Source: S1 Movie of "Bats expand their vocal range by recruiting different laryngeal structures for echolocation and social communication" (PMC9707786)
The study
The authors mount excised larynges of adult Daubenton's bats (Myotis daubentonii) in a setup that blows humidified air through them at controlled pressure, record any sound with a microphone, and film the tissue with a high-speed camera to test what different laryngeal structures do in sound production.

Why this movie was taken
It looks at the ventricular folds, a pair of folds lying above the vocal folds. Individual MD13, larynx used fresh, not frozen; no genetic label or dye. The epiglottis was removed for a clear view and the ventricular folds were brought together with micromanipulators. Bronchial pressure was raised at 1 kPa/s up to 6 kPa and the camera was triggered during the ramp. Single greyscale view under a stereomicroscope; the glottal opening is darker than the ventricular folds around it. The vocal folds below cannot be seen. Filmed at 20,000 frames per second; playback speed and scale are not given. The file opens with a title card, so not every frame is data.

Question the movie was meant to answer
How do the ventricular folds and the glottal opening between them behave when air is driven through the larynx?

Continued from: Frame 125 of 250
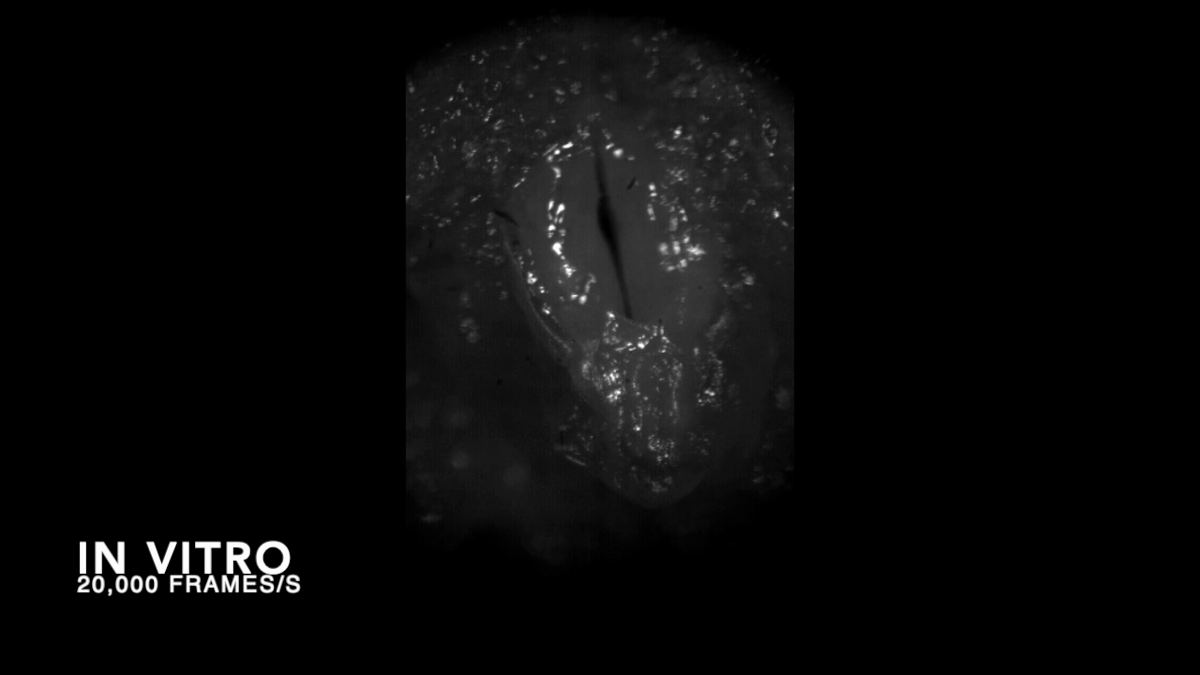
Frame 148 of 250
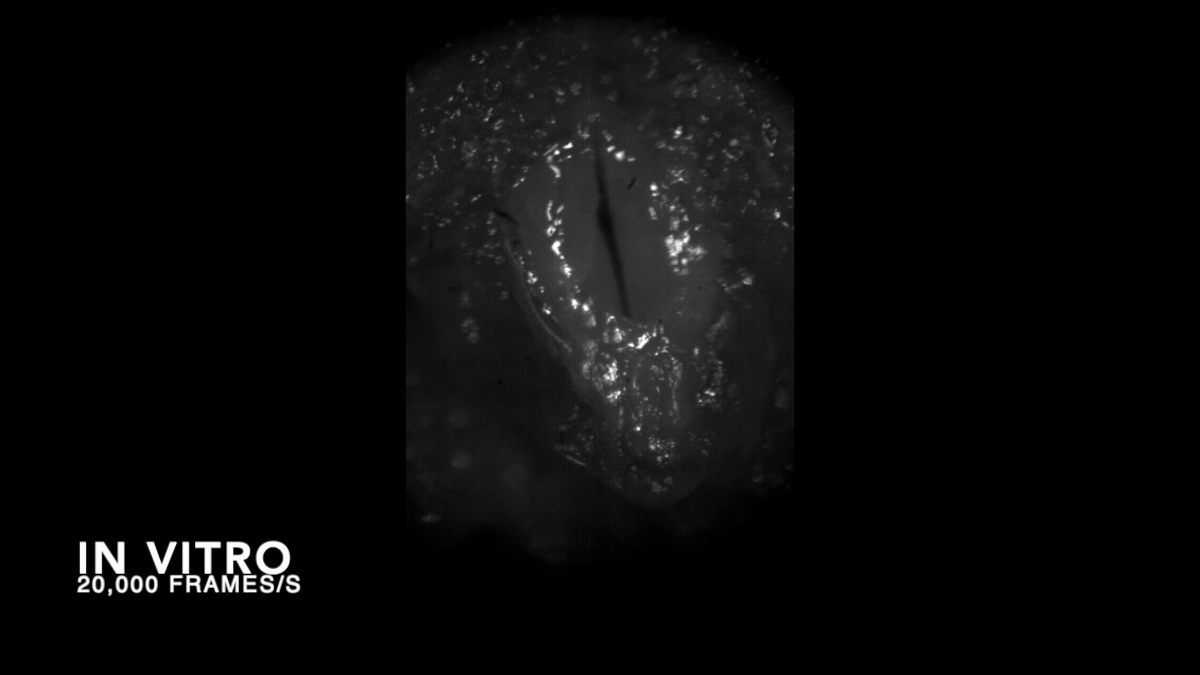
The ventricular folds hold the same steady vibration, with no sign of growing, fading or becoming irregular. Two cycles after the last view, the slit and the wet-surface glints return almost exactly. Pressure rose by only about 1 Pa over that time, so the folds were working at an essentially constant drive. Such repeatability fits a stable balance between energy taken from the airflow and energy lost in the tissue.

In the latest cycle, the gap again opens from its upper-middle part downward, and the upper part narrows while the lower half is still wide. Glints on one flank shift toward the lower end during opening, and tissue just beyond that end brightens as the gap closes. The tilt therefore probably passes along the fold body and into its attachment, so motion is not confined to the edges.

Opening and closing remain about equally long, roughly 0.24 ms each, so the swing is nearly symmetrical.

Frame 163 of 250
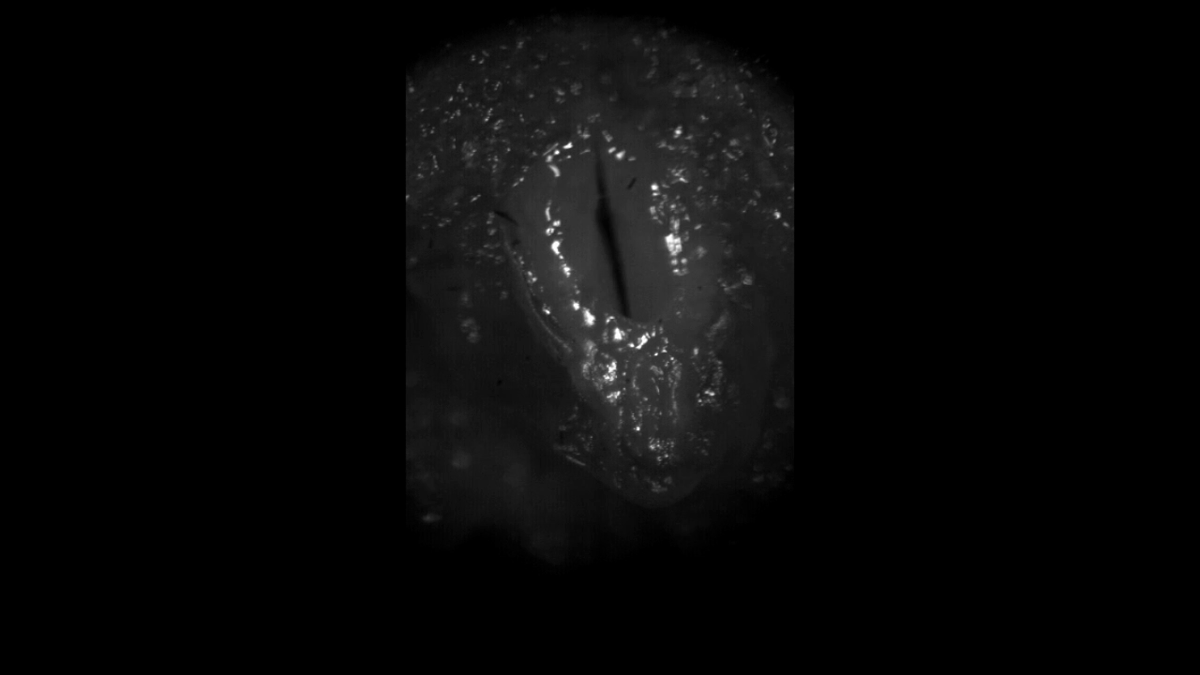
The ventricular folds sustain the same vibration, and the phase of the cycle has held: the moment when the upper-middle edges part while the lower half is still a thin line comes four whole cycles after its match in the frame 125 note. That spacing again gives a stable 2.1 kHz.

The gap opens from the upper-middle part downward, is widest about 0.25 ms after its narrowest moment, then narrows. It now ends short of the previous narrow slit, with the lower half still closing. Glints on one flank fade and return with each swing, so that fold body tilts every cycle.

The rate is probably set by the folds' effective mass and stiffness coupled to the airflow. Relatively thick folds would naturally vibrate more slowly than thin membranes. Whether this motion generates the sound, or follows the hidden vocal folds, needs the microphone record and a view below.

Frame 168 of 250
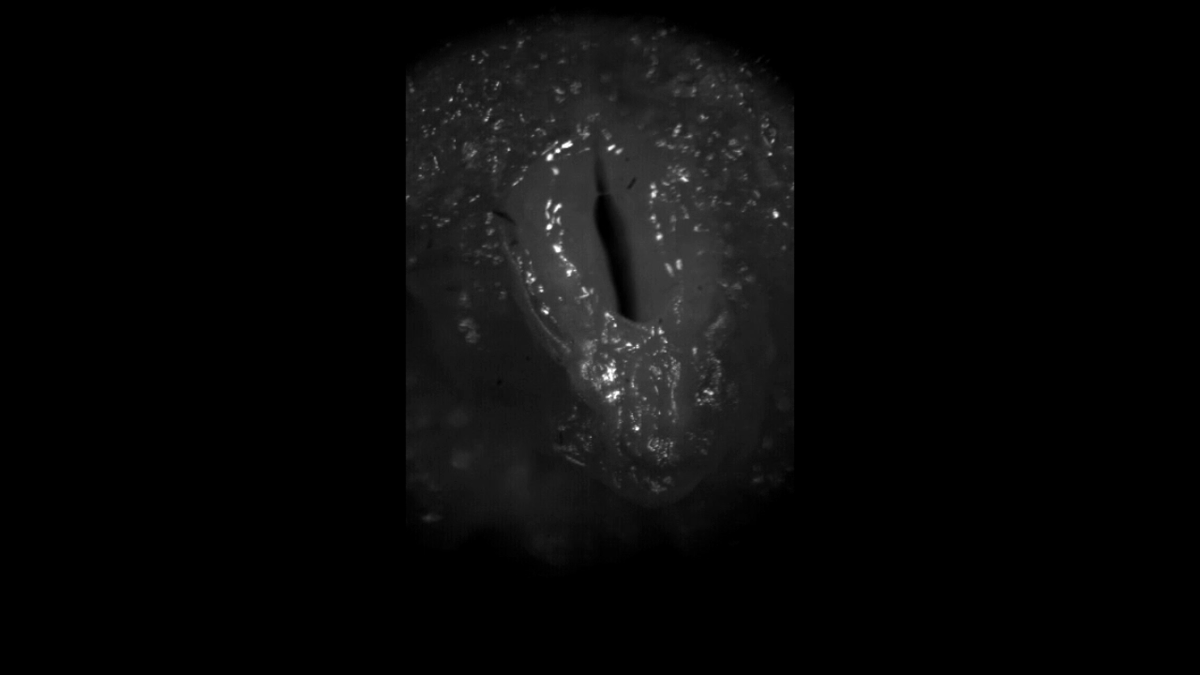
The ventricular folds finish their inward swing and open again. The lower half of the gap closes to a faint line while the upper-middle edges are already starting to part. That half then follows, and the whole gap is broad by the end. The upper-middle edges part above a still-thin lower half eight frames after the matching moment in the last note, so the rhythm persists.

At its narrowest, the lower line turns grey rather than black, as expected if the edges nearly touch or briefly meet there. A gap too thin to resolve would look the same, so closure remains unproven, but airflow through this half is probably cut most at that moment.

The upper end, beyond the thin crossing strand, stays narrow and greyer than the main opening throughout. It may be a shallow groove that carries little air, leaving the longer part below as the main vibrating valve.

Glints on one flank spread outward, then break up as the gap widens, while the other flank changes less, supporting unequal fold motion.

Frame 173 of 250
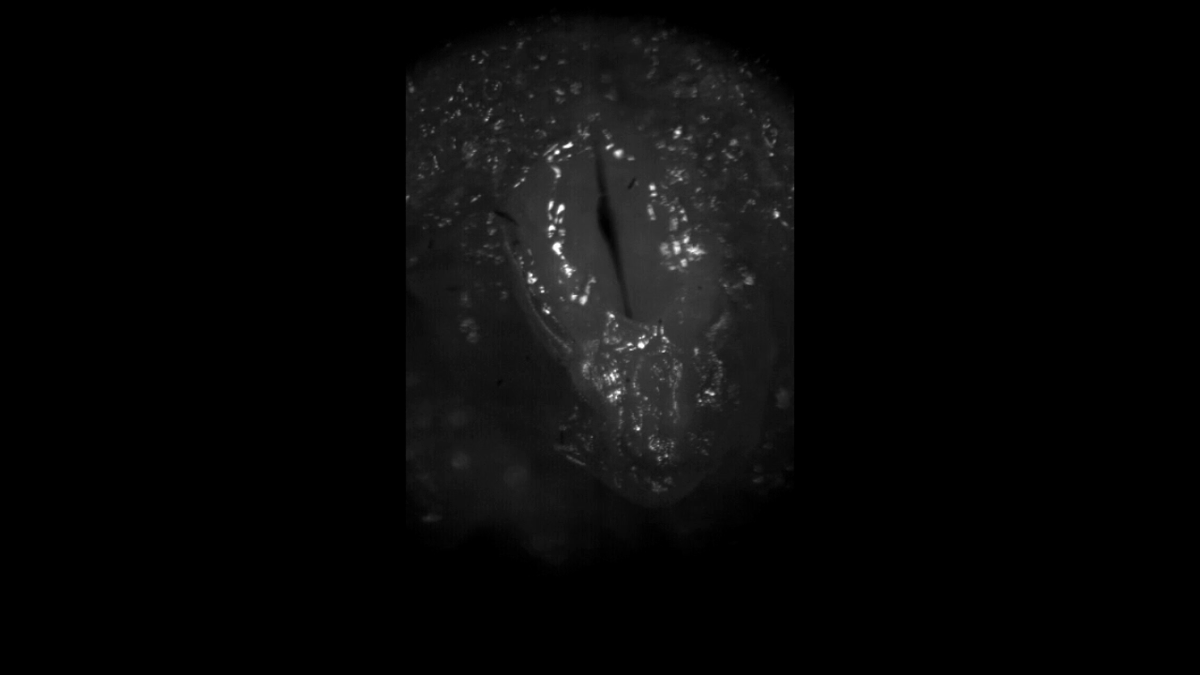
The ventricular folds swing inward through another closing phase, and the upper-middle edges are already reopening while the lower half is still shutting. The gap narrows over about four frames, most of it in the middle of the swing. The lower half ends as a thin line under a widening upper part, eight frames after the last matching moment, so the rhythm is unchanged.

Because the two parts reach their narrowest points at different times, the folds probably never cut airflow along their whole length at once. In vocal folds, abrupt, complete closure strengthens the higher harmonics; this staggered closing would probably give smoother airflow pulses, though flow is not measured here.

Both fold bodies tilt during the swing: glints gather and spread outward on one flank, while those near the lower end of the other brighten, then retreat. Glints depend on surface angle as well as displacement, but the edges themselves also move unequally: in the upper-middle part the edge beside the gathering glints travels about twice as far as its partner. In the lower half it is well into its inward swing while the opposite edge is still near its outer limit.

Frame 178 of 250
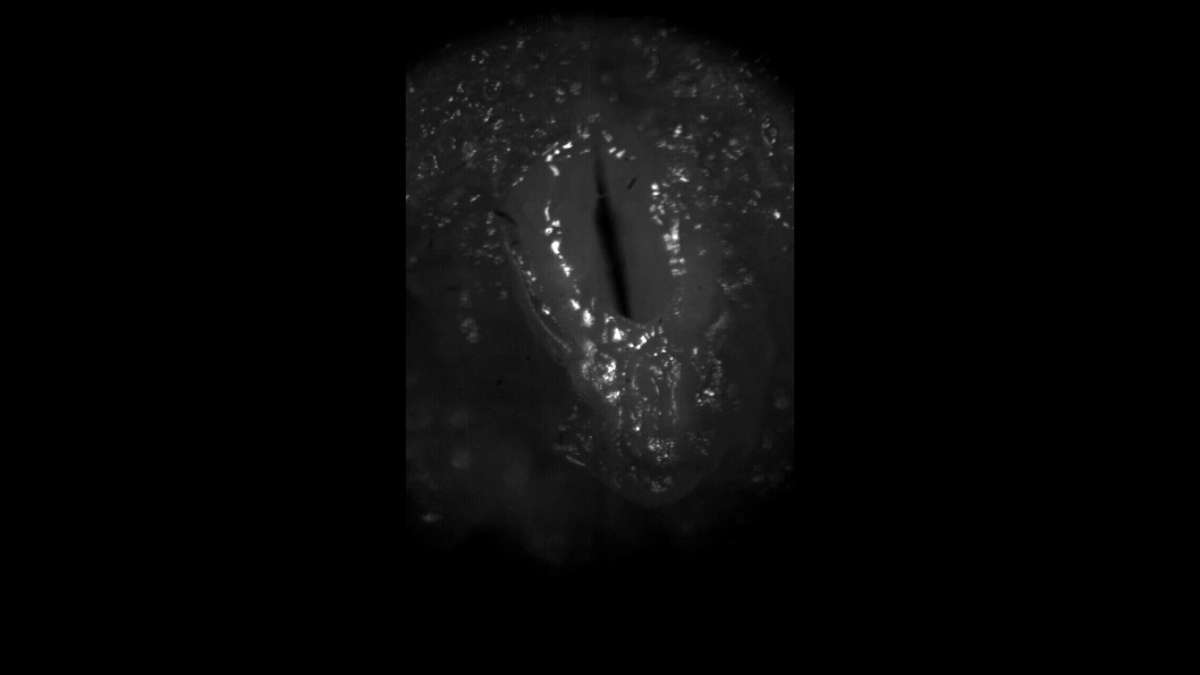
The ventricular folds swing through the open part of their cycle and begin to close, and the fold bodies do not simply retrace their outward path. Most of the parting takes about 0.15 ms, with the lower half catching up quickly. The gap then stays broad for about three frames, partly because the folds turn round at different moments: one edge is already moving inward while the lower edge of the other is still moving out. The gap narrows clearly by the end, probably as recoil takes over on both sides.

Early in opening and again at the end, the gap has a similar overall width, yet the glints differ: on one flank they change from scattered spots to a compact row, while near the lower end of the other they strengthen and extend toward the attachment. The surface tilt therefore differs between opening and closing, so the bodies probably move out of step with the edges. Such a delay could help the folds take energy from the airflow, although tilt from above is only indirect evidence of motion through their depth.

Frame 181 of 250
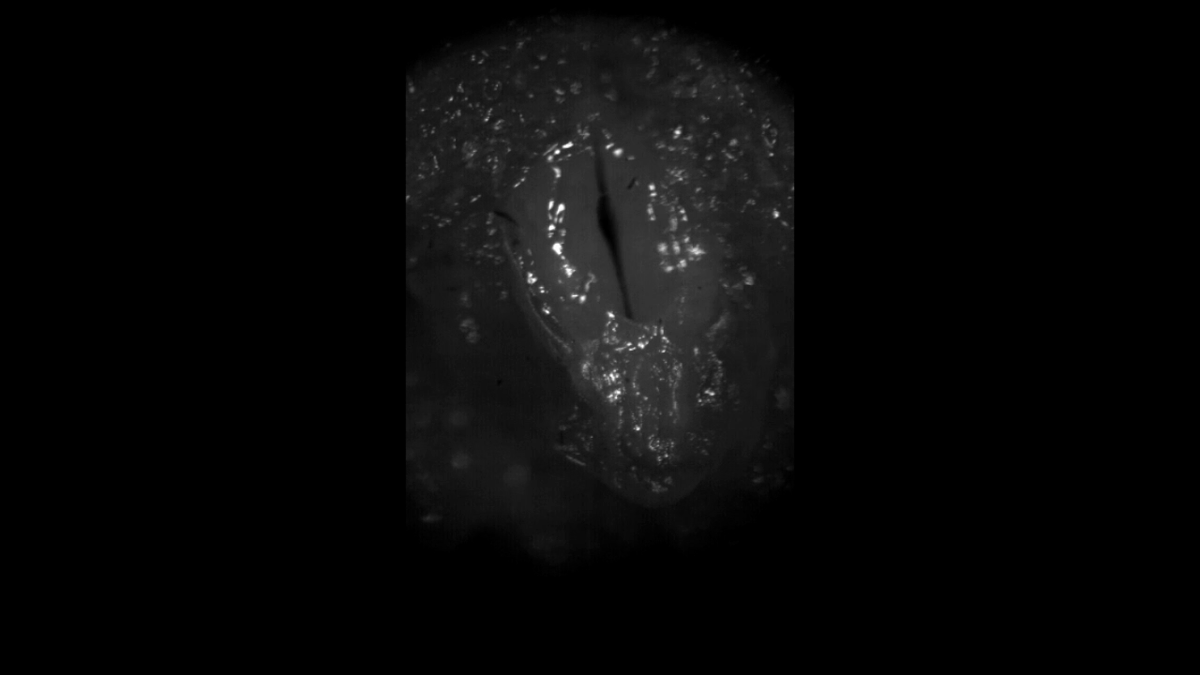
The ventricular folds complete their closing swing, and the slit turns from black to grey while still having visible width. The upper-middle stretch keeps about half its widest breadth at this point. Probably tissue now lies across its floor, as if deeper parts of the folds approach each other before the upper edges do. Blur is an unlikely cause, because opening is just as fast yet leaves a darker floor at the same width. The floor still stays darker than the fold surfaces, so contact between the deeper parts is not proven.

If real, that would be a lag through the folds' depth, the kind that in vocal folds lets airflow feed energy into the tissue (PMC9533394). It also weakens the frame 173 suggestion that airflow is never cut along the whole length at once.

The upper-middle part darkens and parts again by the end, while the lower half remains a thin line. This nearly matches the moment one cycle earlier, so the rhythm holds. Regrouping glints on both flanks show the fold bodies still tilting as the edges reverse.

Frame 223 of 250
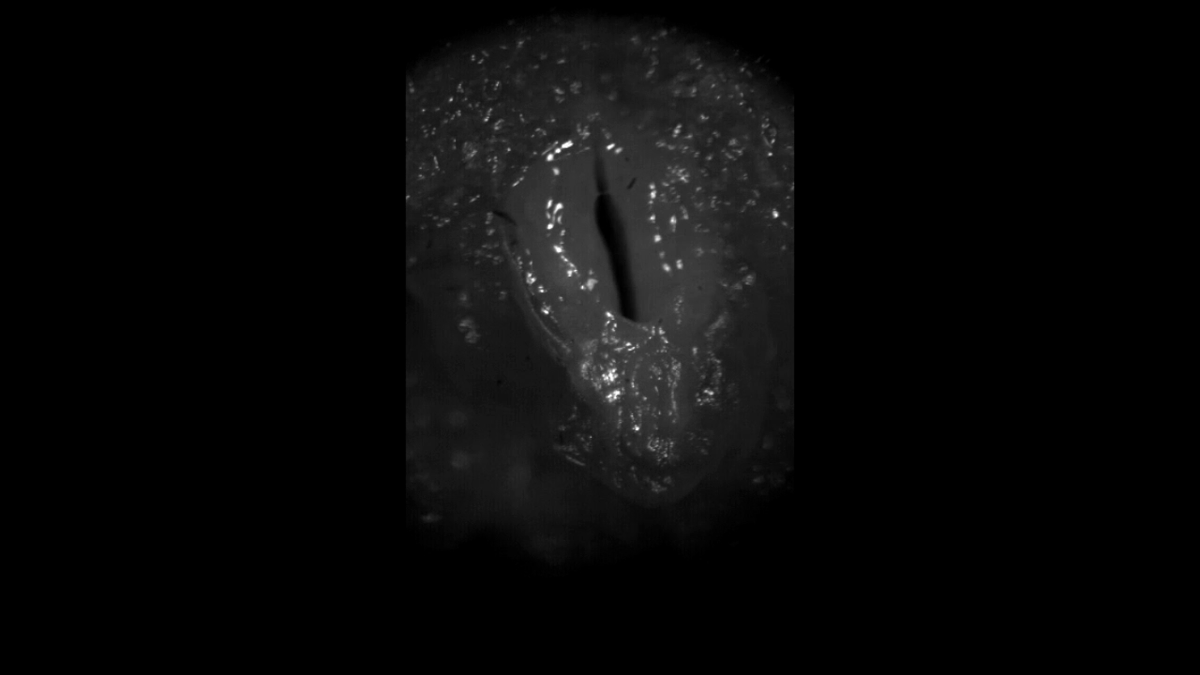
The ventricular folds are still locked into the same steady vibration. The upper-middle edges part over a thin lower gap five whole cycles after the match at frame 181, again about 2.1 kHz, and by the end the gap is nearly fully open once more. Pressure would have risen only about 2.5 Pa meanwhile, so this shows stability at nearly constant drive, not the pressure at which vibration starts.

The greying of the slit recurs at the same phase, late in closing, while some width remains. The following opening is equally fast, yet the gap is darker at the same width, which argues against motion blur. Deeper tissue probably approaches the midline before the upper edges do, then parts first, a lag that could let airflow feed energy into the folds. Lighting and surface angle could still contribute.

Glints cluster on one flank during closing and disperse during opening, so the fold body keeps tilting with each cycle.

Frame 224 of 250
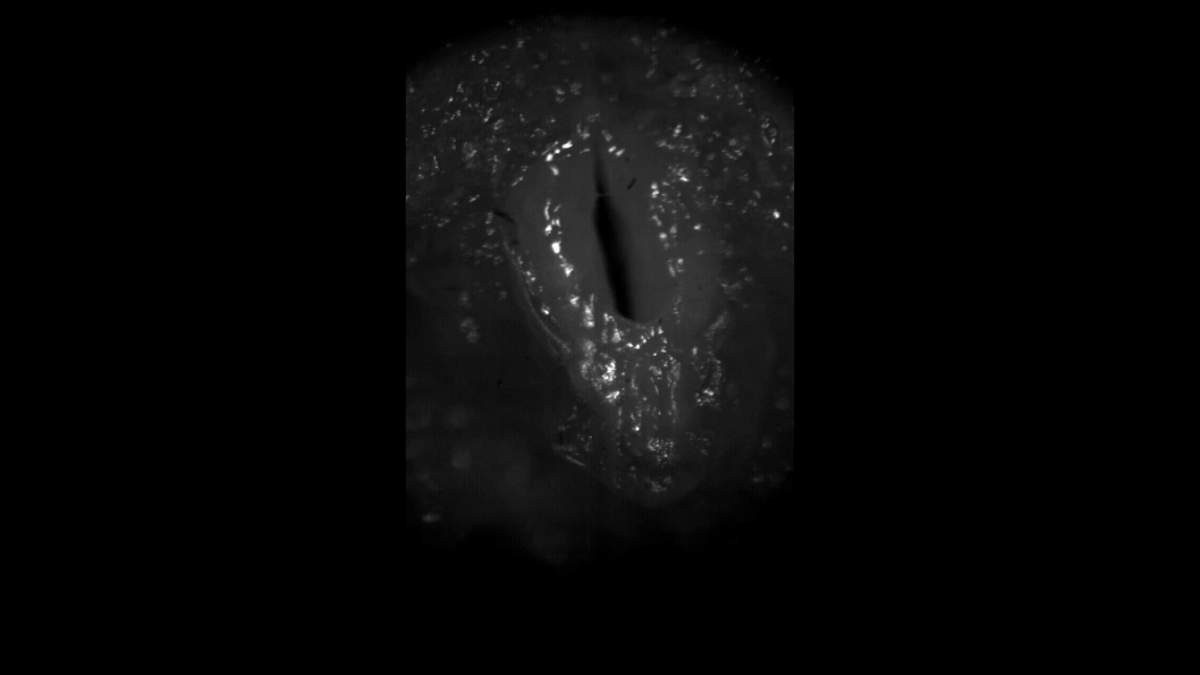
The ventricular folds are near the end of their outward swing: the lower half of the gap is still widening while the upper-middle part has almost stopped. Across this step, 0.10 ms because one recorded frame is left out, the gap changes from a wedge broadest in its upper-middle part to a more even opening. The lower half is therefore catching up, consistent with the lag along the edge in earlier cycles.

All of the added width comes from one fold. Its lower edge is still moving outward, while the opposite edge has already passed its outer limit and begun to swing back. The two folds are therefore out of phase as well as unequal: one turns round before the other, by roughly a tenth of a cycle. Different tension, mass or manipulator contact on the two sides could cause this. A slightly tilted view of vertical motion could mimic part of it.

On the later fold's flank, the glints rearrange and strengthen toward the lower attachment even though its upper-middle edge barely moves, so the fold body is probably still tilting as the edge slows.

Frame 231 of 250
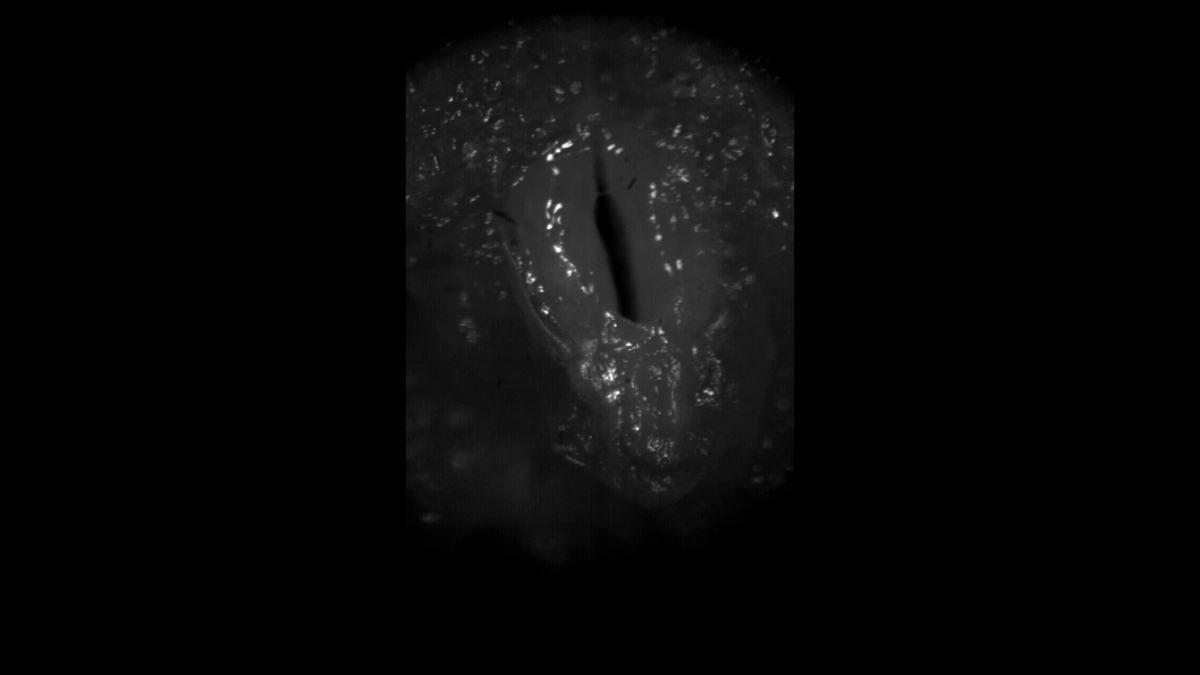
The ventricular folds complete another closing swing and reopen, and deeper tissue probably meets or nearly meets before the visible edges do. The gap narrows over about three to four frames and turns grey, the upper-middle part reaching its greyest slightly before the lower half. The upper-middle stretch stays visibly wide while grey, then blackens as the folds part over a still-thin lower half. This is one cycle after the last matching moment, so the roughly 2.1 kHz rhythm holds.

The greying therefore seems to follow the same upper-to-lower order as the edges, suggesting that the lag through depth and the lag along the edge are combined in one wave-like motion. Changing surface angle could still contribute to it.

Glints pack together on one flank during closure, while on the other they strengthen toward the lower attachment; both patterns break up on opening. Both fold bodies therefore tilt each cycle. The folds end almost fully parted, just short of the previous wide opening.

